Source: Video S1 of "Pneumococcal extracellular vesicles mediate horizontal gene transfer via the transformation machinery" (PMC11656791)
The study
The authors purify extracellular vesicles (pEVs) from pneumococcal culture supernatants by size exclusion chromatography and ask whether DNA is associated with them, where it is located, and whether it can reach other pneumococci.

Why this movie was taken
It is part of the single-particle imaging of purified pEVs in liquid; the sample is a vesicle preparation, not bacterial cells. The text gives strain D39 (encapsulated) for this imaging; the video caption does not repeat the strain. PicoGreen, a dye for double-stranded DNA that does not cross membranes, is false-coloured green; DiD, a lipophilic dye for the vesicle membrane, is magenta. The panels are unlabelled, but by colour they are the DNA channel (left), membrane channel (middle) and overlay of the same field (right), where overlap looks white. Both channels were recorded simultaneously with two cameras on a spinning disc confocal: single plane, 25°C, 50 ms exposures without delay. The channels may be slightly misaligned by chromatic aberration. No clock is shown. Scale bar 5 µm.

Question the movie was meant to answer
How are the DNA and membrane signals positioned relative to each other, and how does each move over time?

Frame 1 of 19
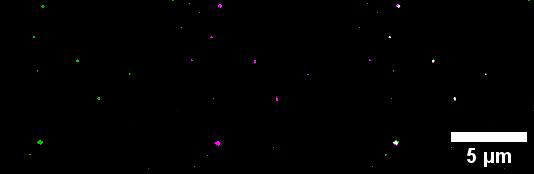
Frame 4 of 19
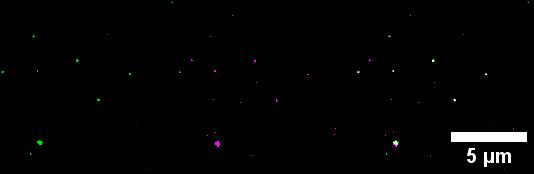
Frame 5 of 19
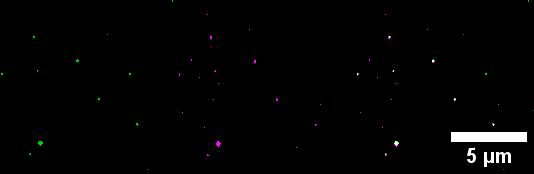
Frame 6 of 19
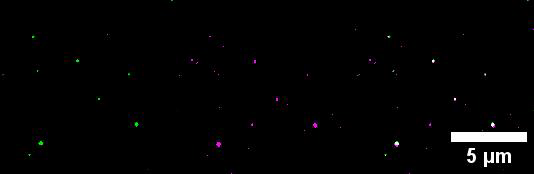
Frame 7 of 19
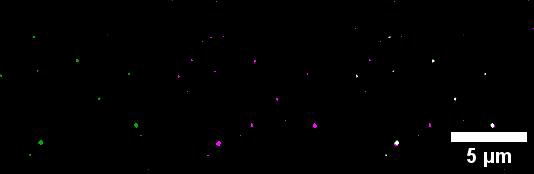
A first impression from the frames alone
The recurrent DNA-free 'vesicles' all sit at one fixed displacement from a brighter DiD particle, so they may be ghost images. Seen in frames: each of the three recurrent DiD-only spots lies directly left of a doubly labelled particle, at nearly the same height and nearly the same distance (about 4.1-4.2 µm by the scale bar). The long-standing spot pairs with the upper-centre vesicle (frames 1-19). The spot between the bright vesicles pairs with the right bright vesicle: it appears as that vesicle brightens (frames 5-6), appears to creep sideways and downward with it (6-10), returns with it by 13, and is lost in 14 when that vesicle's DiD is lost. A faint speck the notes did not single out recurs at one place in frames 1, 3, 4, 5, 12, 13, 17 and 18, at the same displacement from the mid-field vesicle. PicoGreen shows no matching copies. Independent vesicles should not share one vector. Inference: a displaced reflection or crosstalk image in the DiD light path is simplest. The notes' claim that DNA load varies, and the use of DiD-only spots as evidence against DiD bleed-through, would then lose their main support. Counter-evidence: the middle spot in frame 12 is nearly as bright as its supposed source, and the faint speck is missing in several frames, so brightness does not track simply. One-frame DiD-only specks (such as frames 11 and 18) do not fit the rule.

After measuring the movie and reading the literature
Membrane-only "vesicles" look like ghost images
Three membrane-only spots that keep reappearing in this movie are very probably displaced optical copies of brighter, doubly labelled particles about 63 pixels to their right, rather than vesicles without DNA.

The decisive tests, far-red beads or raw data with the sample moved, cannot be run here, so the optical cause is inference. What can be seen supports the first reader.

The movie shows pneumococcal vesicles stained for DNA and membrane, mostly near-still. Three membrane-only spots recur, in 19, 10 and 8 of 19 frames. All 3 lie about 63 px left of, and 0.8-1.3 px above, a brighter doubly labelled particle. Random placement gave three sharing a vector in 0 of 10,000 draws, though a looser whole-field test gave 4%.

Movement is the stronger test, and only 1 of 3 pairs moves enough. Its copy follows it step by step (r 0.85, 0.84, frames 6-13), and no frame shuffle of 20,000 gave so constant a separation. Other spots do not share the motion. The copy is seen in 10 of 15 frames with its partner and 0 of 4 without. No copy lies to the right of 5 other spots, and none is in the DNA channel. Compression is unlikely, since copies recur in the separately placed merged panel.

Fig. 1C repeats the pattern: 3 of 4 magenta-only spots share one leftward vector, and the 4th's source would be off the frame (by eye).

Several measurements do not fit easily. Copy brightness varies from 0.05 to 1.00 of its partner with no significant correlation in any pair. Two dim right-side sources have no copy and a third has only doubtful ones. In autocorrelation the 63 px peak ranks fourth. The partner's DNA signal predicts the moving copy as well as its membrane signal does, so the dye that is copied is not settled. One-frame specks are unrelated.

A ghost of some kind is about 92% likely; a reflection in the two-camera, 565 nm dichroic optics is the simplest form.

For biology, the paper's co-localisation and co-diffusion do not need these spots. What falls is their use as DNA-free vesicles, or as evidence against dye bleed-through; brightness in the two channels rises together across 13 sites (rho 0.95), which leaves bleed-through open. All 11 other recurrent membrane sites carry DNA signal, but that cannot be read as biology from one field. The passages and legends read do not mention ghosts; the Fig. S2 plot could not be seen. The nearest opened paper warns of dye aggregates, not optical copies.

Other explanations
1. Independent DNA-free vesicles by chance: under 2%. For: erratic brightness. Against: 0/20,000 shuffles match B's rigid separation, 0/10,000 placements, Fig. 1C repeat.
2. Vesicles physically joined over 4 µm: under 1%. For: co-motion in 1 pair. Against: same length and direction in 3 of 3.
3. Video compression copying blocks: about 2%. For: visible blocks, offset near 64 px. Against: 62.9-63.2 px, follows motion; B appears in the merged panel in the same 10 of 10 frames and M in the same 8 of 8 at grey 80 or more (one further M frame at 103-119 level is none), at a different block phase; also in a still figure.
4. Field drift: excluded by control spots.
5. Spinning-disc pinhole crosstalk, one kind of ghost: about 8% within the ghost class. For: pinhole microscope. Against: one-sided, one camera (inference about expected pattern).
6. Displaced PicoGreen light on the red camera, another kind of ghost: about 10% within the ghost class. For: B's motion fits PicoGreen as well (r 0.92, 0.96) and presence is equal. Against: PicoGreen-strong, DiD-weak site (129,74) has no copy; green-only Fig. 1C spots have none.
7. Deliberate duplication: no evidence.

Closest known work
No opened paper reports this ghost. Nearest opened: PMC13145352 (opened in passages): DiD and other dyes give non-vesicular signals, dye-only controls needed; same warning about dye-only signals, different cause (aggregates, not optics). PMC8977970 (opened in passages): by nano-flow cytometry, DNA-positive human vesicles range from about 30 to 80% and free DNA is abundant, also after SEC; so DNA-negative vesicles are real elsewhere; no optical ghosts. PMC10760141, the preprint (opened in passages): same microscope and analysis, no ghost mention found. PMC11656791, the source (opened in passages). PMC8115156 (search abstract only): stray light in optical instruments. What is left as new: only the identification of these particular spots as copies in this movie and Fig. 1C. Displaced ghosts from reflections are general optical knowledge.

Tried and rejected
Autocorrelation: a 63 px peak in DiD (0.65 of maximum) and none listed in PicoGreen, but it ranks fourth because immobile real pairs dominate; so the reader's proposed single-peak test is not cleanly met. Intensity tracking: not significant for any pair. M against partner brightness: none. Transient specks as ghosts: rejected. Dye-source test: DiD and PicoGreen tie. Bleed-through test: across-site rho 0.95, but site ratios range 0 to 1.87 and within-site correlations range -0.39 to 0.75, so bleed-through is neither shown nor excluded. Figure pixels unavailable to scripts.

